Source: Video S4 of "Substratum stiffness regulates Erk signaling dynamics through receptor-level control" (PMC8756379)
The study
The authors culture MCF10A human mammary epithelial cells on fibronectin-coated polyacrylamide gels of different stiffness, and use live reporters and optogenetic inputs at different pathway nodes to ask how stiffness affects EGFR/Erk signaling.

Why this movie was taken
To drive the pathway from the receptor's cytosolic domain without added ligand. Cells co-express OptoEGFR (membrane-tethered EGFR cytosolic domain, FusionRed and a module that clusters in blue light) and an Erk kinase translocation reporter (ErkKTR-iRFP). The grey signal is taken to be the KTR, which is more nuclear when Erk activity is low and more cytoplasmic when it is high. Left: soft gel, 0.1 kPa; right: stiff gel, 4 kPa. The experiment uses two periods of blue light (450 nm pulses every minute), 120 then 60 min, separated by darkness; exact on/off times are not given. The clock runs 00:00 to 04:10, read as h:min. Spinning-disk confocal; scale bar 30 µm.

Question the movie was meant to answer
How does the reporter's localization change over time under this light schedule, and does it differ between soft and stiff gels?

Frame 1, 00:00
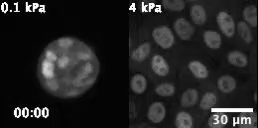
These MCF10A mammary epithelial cells carry a receptor that answers to light instead of ligand. Blue light clusters OptoEGFR, bringing the membrane-tethered EGFR cytosolic domains together so that they can trans-phosphorylate and signal through Ras, Raf and MEK to Erk. Active Erk phosphorylates the KTR, which favours its export from the nucleus; when Erk falls, phosphatases reverse this and the reporter returns. Because the input bypasses ligand binding, the experiment asks whether stiffness still affects signaling from the receptor's cytosolic domain onward.

Erk activity is low at the start on the stiff gel: nearly every cell holds the KTR in its nucleus, excluded only from darker spots that are probably nucleoli, while the cytoplasm is almost empty. These cells have spread into a flat layer with well-separated nuclei. On the soft gel, the cells have instead gathered into a compact, rounded cluster about 45 µm across, presumably because the gel offers too little resistance for spreading and cell–cell adhesion dominates. Its brighter patches are probably KTR-filled nuclei, which would also mean low Erk, but stacked cells and out-of-focus light make that less certain. Both cultures therefore look like an unstimulated baseline, probably before light has acted.

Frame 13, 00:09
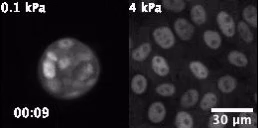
Erk stays low on both gels, and the first nine minutes amount to a steady baseline. On the stiff gel, every nucleus that can be followed still holds the KTR, with dark nucleolus-like spots and a nearly empty cytoplasm. The reporter is not necessarily static: it probably keeps shuttling through the nuclear pores, with import outweighing export while few copies are phosphorylated. In other epithelial cells, strong EGFR or Ras input moves this kind of reporter out of the nucleus within several minutes, so the blue light has probably not started yet, or has only just begun.

The soft-gel cluster keeps its rounded outline, and its bright patches stay in the same places. That persistence fits KTR-filled nuclei in tightly packed cells, though stacking still prevents a clean nuclear-to-cytoplasmic comparison. So far, neither stiffness shows the spontaneous Erk pulses that MCF10A cells can produce in other settings.

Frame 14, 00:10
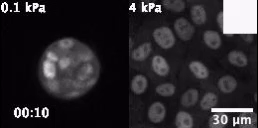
The optogenetic input has probably just been switched on: a solid square now covers one corner of the stiff-gel view, most likely the authors' light-on marker. That would make the first ten minutes a true dark baseline, as suspected, and would start the clock for both cultures.

Erk has not visibly responded yet. On the stiff gel, the uncovered nuclei still hold the KTR and the cytoplasm remains nearly empty, while the soft-gel cluster keeps the same bright patches. A lag is expected. Light-induced clustering of such modules typically takes seconds to a minute or so, but the signal must then pass from the phosphorylated EGFR domains through adaptors, Ras, Raf and MEK. Enough KTR must also be phosphorylated and exported to shift its balance across the nuclear envelope. The receptor domains may therefore already be clustering, but this reporter cannot show that step.

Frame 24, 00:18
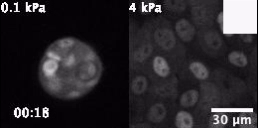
Erk has now switched on in many stiff-gel cells, about six to eight minutes after the presumed start of light. One nucleus begins to dim by 00:16, then by 00:18 roughly ten have lost much of their KTR. Several blend into a cytoplasm that has brightened to match, as expected when phosphorylation tips the reporter toward export. Bleaching or a focus change would not explain this, because neighbouring nuclei stay bright and sharp. The lag followed by a rapid shift suggests that signal first builds through Ras, Raf and MEK, then Erk rises steeply.

About six cells still hold the KTR in the nucleus beside responders under the same light. They probably carry too little OptoEGFR, or respond more slowly; its FusionRed tag is not shown here, so this cannot be checked.

In the soft-gel cluster, the brightest patches dim only slightly and remain distinct. No clear reporter export is visible there yet, though stacking could hide a partial response.

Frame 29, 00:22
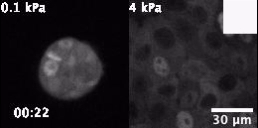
Erk activation has spread through nearly all the stiff-gel cells, and early responders have gone from equal KTR levels to full inversion: their nuclei are now dark holes in a brighter cytoplasm. Export thus outpaces import strongly enough to empty the nucleus rather than merely balance it. Most of the earlier holdouts were late, not unresponsive. The central one was bright at 00:18 and blends with its cytoplasm by 00:21–00:22, while two others keep a brighter but fading nucleus. Each cell crosses over within a few minutes, but start times differ, probably because OptoEGFR level or downstream pathway abundance sets how soon Erk rises.

The soft-gel cluster is now responding too. A ring-shaped nucleus on one side loses its outline by about 00:20–00:21, other patches fade, and the cluster becomes more uniform, as expected if KTR is leaving nuclei. A few bright spots remain. Signaling from the EGFR cytosolic domain to Erk therefore appears to work on soft gel, though one stacked cluster cannot settle whether it is slower or weaker.

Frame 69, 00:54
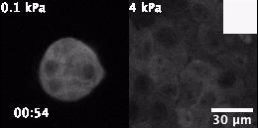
Erk activation becomes nearly complete on both gels, then eases on the stiff gel while the light marker stays on. By 00:28-00:32 almost all stiff-gel cells, including the late responders, have emptied their nuclei of KTR, with the typical nuclear signal down to about half that of the cytoplasm. One nucleus beside the marker stays bright throughout, so that cell may lack a working input. From about 00:40 nuclei blend back toward their cytoplasm, and by 00:54 the typical nuclear-to-cytoplasmic ratio has risen to about 0.75, although several nuclei remain dark. This is partial adaptation, with export and import nearer balance. Negative feedback from Erk onto SOS and Raf, induced phosphatases, or loss of OptoEGFR could cause it. Bleaching does not explain it, because the field's total KTR signal barely changes while the reporter moves between compartments.

The soft-gel cluster now gives a clear answer: its bright ring-shaped nucleus inverts between 00:22 and 00:28, and two or three dark nuclei persist to 00:54. Erk thus responds strongly there too, apparently with less decline so far, though one cluster cannot establish a stiffness effect.

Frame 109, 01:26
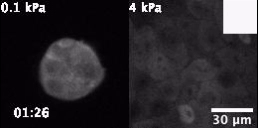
Erk activity keeps easing under continued blue light until about 01:10, and cells drift apart as it does. On the stiff gel, the typical nuclear-to-cytoplasmic KTR ratio climbs to about 0.9 and then stops rising. One cell low in the field largely switches off: its nucleus begins refilling by 00:54, stands out with a dark nucleolus-like spot by 01:00-01:04, and stays bright to 01:26. The left-of-centre cell holds a weaker nuclear excess. A cell toward the right does something different: it overshoots to a clear nuclear excess near 01:02, then re-exports its KTR and falls below balance by about 01:20, so Erk rose again there although the light had not changed. A few nuclei remain dark throughout. Because these differences occur side by side, bleaching or focus cannot explain them. In fibroblasts carrying a light-activated FGF receptor, steady drive gives sustained ERK in high expressers and oscillating ERK in low expressers [PMC9189677], so differences in OptoEGFR level are a likely cause here.

In the soft-gel cluster, the dark nuclei persist but lose contrast after about 01:04, so Erk is probably easing there too, which weakens my earlier impression of less decline. Bright patches appear at the upper edge from about 01:10; they could be refilling nuclei or KTR-rich cytoplasm moving into focus.

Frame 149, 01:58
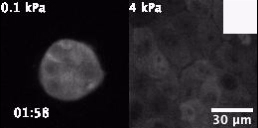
Erk activity has settled into an uneven plateau: after about 108 minutes of presumed light, feedback has weakened the response without shutting the pathway off. On the stiff gel, the typical nuclear-to-cytoplasmic KTR ratio stays just below balance, near 0.8, slightly lower than its 01:10 peak, so adaptation has not run on toward the dark baseline. The cell right of centre deepens its KTR depletion, from about 0.7 to 0.5, and the large upper-left nucleus also stays darker than its cytoplasm throughout. The low cell that had switched off is partly reactivating: its nucleus stays bright to about 01:36, then loses contrast with its cytoplasm by 01:58. The left-of-centre cell drifts the other way and slowly gains nuclear KTR. Erk therefore drifts both ways under constant input, as feedback and drive rebalance in each cell.

In the soft-gel cluster, at least two dark nuclei persist, so Erk remains active there too. The upper-left edge patch narrows into a streak beside a dark nucleus, which favours KTR-rich cytoplasm over a refilling nucleus; the patch at the top remains ambiguous. No clear stiffness difference in maintenance emerges.

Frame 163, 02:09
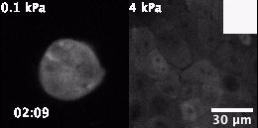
Erk stays partly active on both gels up to about the last minute of the first stimulation: if light began at 00:10, its 120-minute period should end near 02:10, and the marker is still on. The plateau is therefore still a balance between receptor drive and feedback, and any refilling seen so far has happened under light rather than after its removal.

On the stiff gel, the right-of-centre cell keeps its KTR-depleted nucleus, so strong Erk output can last the whole pulse. The left-of-centre nucleus still holds more KTR than its cytoplasm, with dark nucleolus-like spots, while the upper-left nucleus loses some contrast with its surroundings. These small opposite states again point to cell-specific balances.

In the soft-gel cluster, the lower-left dark nucleus fades gradually, but the one above it and another toward the right remain visible. Erk is probably still easing there, although slight focus drift could blur one nucleus.

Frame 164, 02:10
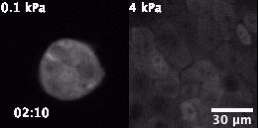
The optogenetic drive has probably just ended: the light-on marker disappears at 02:10, exactly 120 minutes after it appeared, which confirms it as the stimulus marker. Erk output has not visibly changed yet. The right-of-centre stiff-gel cell still has a KTR-depleted nucleus, and the soft-gel cluster keeps its dark nuclei. That persistence is expected, because OptoEGFR clusters must fall apart, phosphatases must quiet the receptor domains, MEK and Erk, and the KTR must then be dephosphorylated and re-imported. In other optogenetic systems, this takes minutes to tens of minutes.

With the marker gone, the stiff-gel cell beside it is fully exposed: its elongated nucleus is filled with KTR around dark nucleolus-like spots, above a dim cytoplasm. This is probably the cell that stayed bright by 00:54, so it still fits one lacking a working input. Because it was partly covered, a brief response cannot be excluded.

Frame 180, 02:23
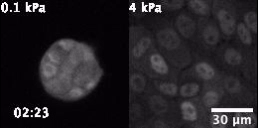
Erk is switching off across both cultures now that the receptor drive is gone. On the stiff gel, KTR distribution barely changes until about 02:16. Several nuclei then refill by 02:19, and by 02:23 nearly all stand out with nucleolus-like spots. Even the strongly depleted right-of-centre nucleus passes through balance to slight nuclear excess. The 6–9 minute lag probably reflects OptoEGFR cluster disassembly, then loss of MEK and Erk phosphorylation, before phosphatases free KTR for net import. Nuclei near balance under light were thus still receiving substantial Erk signal: feedback had lowered it, not ended it. The left-of-centre nucleus also brightens further, so that cell retained some activity, whereas the elongated upper-right nucleus changes little, as expected without a working input.

The soft-gel cluster follows: its left dark nucleus becomes a bright ring by 02:23, and the right one fades into its surroundings. Shutdown therefore works on both stiffnesses, with perhaps slightly slower refilling in the cluster, where stacking limits comparison.

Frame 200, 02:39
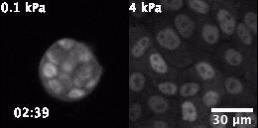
Erk has fallen far enough that both cultures show a low-Erk pattern 29 minutes after the light went off, but recovery is still incomplete. On the stiff gel, the slower nuclei, including two toward the upper left and a faint one at lower left, become KTR-rich by about 02:28-02:31, and every tracked cell keeps gaining nuclear KTR after that. The typical nuclear-to-cytoplasmic ratio reaches about 2, against about 3.3 before any light. The elongated cell without a visible response keeps its own ratio, so the shortfall is real rather than a focus or bleaching effect. It could reflect some residual Erk activity after two hours of drive, or slow dephosphorylation and re-import of the exported KTR. No cell visibly re-exports it, so Erk activity in this field depended on continued light.

The soft-gel cluster also recovers cell by cell. Its left nucleus changes from a ring to a well-filled nucleus by 02:33, the bottom and lower-left nuclei emerge from about 02:20 and 02:26, and central and upper-right patches sharpen until 02:39. Stiff-gel nuclei are still filling over the same minutes, so this late sharpening does not by itself show slower shutdown on soft gel.

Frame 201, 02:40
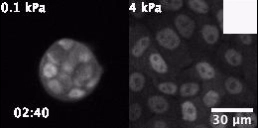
The second round of receptor drive has probably just begun: the light-on marker returns at 02:40, 30 minutes after the first pulse ended, so a 60-minute pulse should last until about 03:40. Erk output has not changed yet. Uncovered stiff-gel nuclei still hold the KTR around nucleolus-like spots, and the soft-gel cluster keeps its bright nuclei. As with the first pulse, OptoEGFR may already be clustering while the signal has yet to reach the reporter.

The cells enter this pulse from a different starting point as well as with a different history. Their nuclei hold about twice the cytoplasmic KTR level, not the roughly threefold excess seen before the first pulse, so recovery was unfinished when light returned. Feedback products from the first two hours, such as phosphatases or receptor inhibitors, may persist after Erk falls, and some OptoEGFR may have been lost. If so, export should be weaker or later than the first 6-8 minute response; a similar response would suggest that 30 dark minutes largely restored the pathway. The presumed non-responder is again mostly covered by the marker, so its second response will be hard to judge.

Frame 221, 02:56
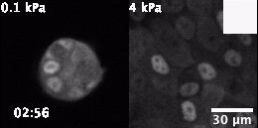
Erk is switching on again on both gels, but later than in the first pulse. On the stiff gel, nuclei keep their KTR until about 02:48. One at the right dims by 02:50, several follow by 02:53, and by 02:56 most blend into a brightened cytoplasm. First export thus begins about 10 minutes after light, versus 6-8 before, and at 16 minutes roughly six nuclei still hold KTR. The 30 dark minutes restored the pathway's capacity to respond, but probably not its full sensitivity: lingering feedback or lost OptoEGFR could both slow Erk's rise.

The five clearest holdouts are the low, left-of-centre and central cells, one farther right and one below the centre, the same five that emptied last in the first pulse. The right-hand cell that led the first response leads again. Each cell therefore seems to carry a stable sensitivity across the dark interval, most simply its own level of OptoEGFR or of a downstream component, on top of a delay shared by all of them.

In the soft-gel cluster, the central and upper-right patches fade by 02:53 and the bottom nucleus by 02:56, while the two left nuclei remain KTR-rich. Onset is therefore similar on both gels this time, which argues against a consistent stiffness-dependent delay.

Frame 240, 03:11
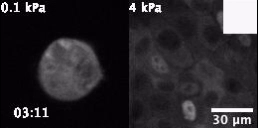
Erk activation now spreads to most remaining holdouts on both gels, but the second response is both slower and shallower than the first. On the stiff gel, several early responders pass from balance to clearly KTR-depleted nuclei between about 02:58 and 03:06, 18-26 minutes after light, whereas inversion was already widespread 12 minutes into the first pulse. The typical nucleus now falls to about 0.7 of its cytoplasm, compared with about 0.5 at the first peak, so the strong initial surge of Erk is not fully repeated. The central holdout loses KTR from about 03:00 and reaches balance only near 03:10, while the left-of-centre nucleus fades gradually and still holds an excess at 03:11.

The low cell keeps its nuclear KTR after 31 minutes. It also exported last in the first pulse and then switched off early under light, so it probably receives a weak input that persistent feedback or OptoEGFR loss has now pushed below threshold, rather than lacking the system from the start.

In the soft-gel cluster, the lower-left nucleus blends away by 03:04, the left ring shrinks to a faint rim by 03:11, and the right nucleus darkens. Late responders therefore occur on both gels, which favours cell-to-cell variation over stiffness as the main source of these delays.

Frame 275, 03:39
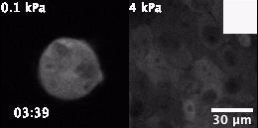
Erk finally rises in the last clear holdout, while several early responders on the stiff gel begin to adapt again. The low cell keeps its nuclear KTR until about 03:22, then drops close to balance between 03:29 and 03:34, about 50 minutes after light. Its threshold was therefore raised, by residual feedback or little OptoEGFR, but still reachable. Its response is brief, with the nucleus regaining a modest KTR excess by 03:39 under light. The left-of-centre nucleus comes close to balance by about 03:20.

Elsewhere, the large upper-left nucleus loses much of its dark contrast after 03:24, and the bright central cell drifts from slight depletion to balance or just above, while its darker right-hand neighbours stay depleted. The presumed non-responder's visible tip below the marker keeps its KTR throughout. The edge that fades beside the marker, between about 03:14 and 03:22, belongs to another, larger nucleus that also emptied late in the first pulse, so it is one more slow responder.

The soft-gel cluster keeps dark right and upper nuclei, with its left ring now blended away, so Erk stays active there without obvious refilling.

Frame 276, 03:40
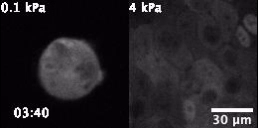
The second receptor drive has probably just ended: the light-on marker disappears at 03:40, 60 minutes after it returned, as the schedule predicts. Erk output has not visibly changed yet. Several stiff-gel cells keep KTR-depleted nuclei, the low cell keeps its modest nuclear excess, and the soft-gel cluster retains its dark upper and right nuclei. After the first pulse, refilling lagged by 6–9 minutes, so a similar delay is expected while OptoEGFR clusters disassemble and phosphatases quiet the pathway.

With the marker gone, the elongated stiff-gel nucleus is fully exposed and filled with KTR around nucleolus-like spots, although light was on until now. Its tip stayed bright through both pulses, so this cell probably lacks enough OptoEGFR. A larger nucleus beside it is also KTR-rich, but its history differs: when the first pulse ended it held only a faint nuclear excess, and it refilled in the dark that followed. It therefore responded to the first pulse at least partly, and either failed to respond to the second or had already switched off again behind the marker.

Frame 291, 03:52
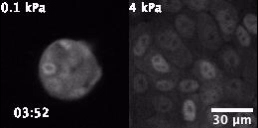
Erk is switching off again on both gels, with a lag much like the first shutdown. On the stiff gel there is little sustained refilling until about 03:45, but by 03:48, eight minutes into darkness, the low, left-of-centre and central nuclei clearly hold excess KTR, and by 03:52 most nuclei show nucleolus-like spots. Every tracked cell begins to refill within about 5-10 minutes, with no clear relation to how depleted its nucleus was. Cells already near balance show nuclear excess first because they have less to regain, while the darkest nuclei, such as the large upper one and one at the right, are only reaching balance or slight excess. The shared lag suggests that the shutdown delay is set mainly by a step common to all cells, such as OptoEGFR cluster disassembly, and that deactivation, unlike activation, was little altered by prior stimulation. The elongated cell and its neighbour near the top stay KTR-rich.

In the soft-gel cluster, the left nucleus becomes a ring by 03:48 and is bright by 03:52; the right nucleus fades to balance and lower patches emerge, while the upper nucleus stays dark. Its first refilling coincides with the stiff gel's, which weakens my hint of stiffness-dependent slowing.

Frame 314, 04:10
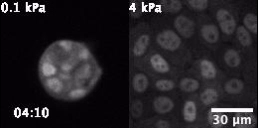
Erk shutdown has gone far enough on both gels to restore the low-Erk pattern, 30 minutes into darkness. On the stiff gel, the slowest nuclei, including the upper cell, two at the right and those at lower left, become KTR-rich by about 03:58-04:01, and all tracked nuclei then keep filling to the end. The typical nuclear-to-cytoplasmic ratio reaches about 2.1-2.2, much as 30 minutes after the first pulse and still below the 3.3 of the starting baseline, so the cells have not yet reached a steady state. The elongated cell's unchanged ratio again argues against a focus effect. The upper cell's nucleus emerges smaller than the dark oval I took for it at 03:52, which was probably mostly cell body.

In the soft-gel cluster, the lower-left and bottom nuclei sharpen by 03:58, the left ring fills in by about 04:01-04:04, and central and right patches become clearer toward 04:10. The upper dark area never refills, so it could be a cell with persistent Erk activity, but may instead be a gap or KTR-poor cell.

Both cultures thus go through two light-driven cycles of Erk activation and shutdown. With nuclei still filling on both gels, the cluster's late sharpening is weak evidence for a difference, and this movie shows no clear stiffness barrier downstream of OptoEGFR; one field per gel cannot exclude a quantitative effect.

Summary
Blue light clusters the EGFR cytosolic domains, which probably trans-phosphorylate and signal through Ras, Raf and MEK to Erk. Active Erk shifts the KTR out of the nucleus, and phosphatases let it return. Erk was low at first (00:00-00:10), with KTR filling the nuclei of spread stiff-gel cells and probably those in the rounded soft-gel cluster. The marker indicates light from 00:10 to 02:10. Stiff-gel nuclei began losing KTR by 00:16-00:18, and nearly all had emptied by 00:28-00:32; the cluster followed by 00:20-00:28. From about 00:40 Erk eased under continued light to an uneven plateau near nuclear-cytoplasmic balance, reached by about 01:10, with some cells drifting off and on again. This fits negative feedback or OptoEGFR loss. In darkness nuclei refilled from about 02:16-02:19. A second pulse (02:40-03:40) re-activated Erk more slowly and less deeply, with export from about 02:50 and one holdout lasting until about 03:30. Refilling resumed by 03:45-03:48. Nuclei were KTR-rich but still filling 30 minutes after each pulse, short of their starting level.

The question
Partly answered. The time course is clear: KTR is nuclear in darkness (00:00, 02:39, 04:10), shifts toward the cytoplasm in light (00:28-00:54, 03:11), partly returns during prolonged light (00:40-01:10) and then holds a plateau to 02:10, and refills nuclei after each pulse. On the stiff gel the typical nuclear-to-cytoplasmic ratio goes from about 3.3 to 0.5, settles at 0.8-0.9, recovers to about 2.1 in the dark, falls to about 0.7 in the second pulse and recovers to about 2.1-2.2. The first surge is thus not fully repeated. Both gels go through both cycles, so soft substratum does not block signaling downstream of OptoEGFR. Whether stiffness changes speed or strength is not settled. The cluster's first response and first refilling seemed slightly slower, but second-pulse onset (02:50-02:56) and second shutdown (03:48) began at similar times. One stacked cluster, in which nuclear and cytoplasmic KTR cannot be cleanly separated, and one field per gel leave small differences open.

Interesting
1. On the stiff gel, the second activation was slower (typical export onset about 13 minutes after light, versus 8) and shallower in all 15 followed cells, while the shutdown lag stayed near 8-9 minutes. Lingering feedback or lost OptoEGFR could raise the activation threshold; the cells also began the second pulse before nuclear KTR had fully recovered. Confidence in the difference is high for this field, low for its cause. Vary the dark interval, quantify FusionRed, and inhibit Erk-induced feedback.

2. Cells kept nearly the same order of response in both pulses (rank correlation about 0.9 in 15 cells), and the same five were last each time. Cells that regained more nuclear KTR during the first pulse also tended to be later in the second. This suggests a stable cell property, such as OptoEGFR level; in fibroblasts with a light-activated FGF receptor, receptor level separates sustained from oscillating ERK [PMC9189677]. The repeat is clear; the cause is a guess. Compare FusionRed with each cell's KTR ratio over repeated pulses.

3. An elongated upper-right stiff-gel cell held nuclear KTR at both light-off times (02:10, 03:40), and its visible tip stayed bright through both pulses, so active cells around it did not visibly recruit it. It may lack OptoEGFR; confidence is moderate because the marker covered most of it. Its neighbour differs: it had partly lost nuclear KTR by 02:10 but was KTR-rich at 03:40, so it may have responded only to the first pulse. Check unmasked images and FusionRed, then add EGF to test the endogenous pathway.

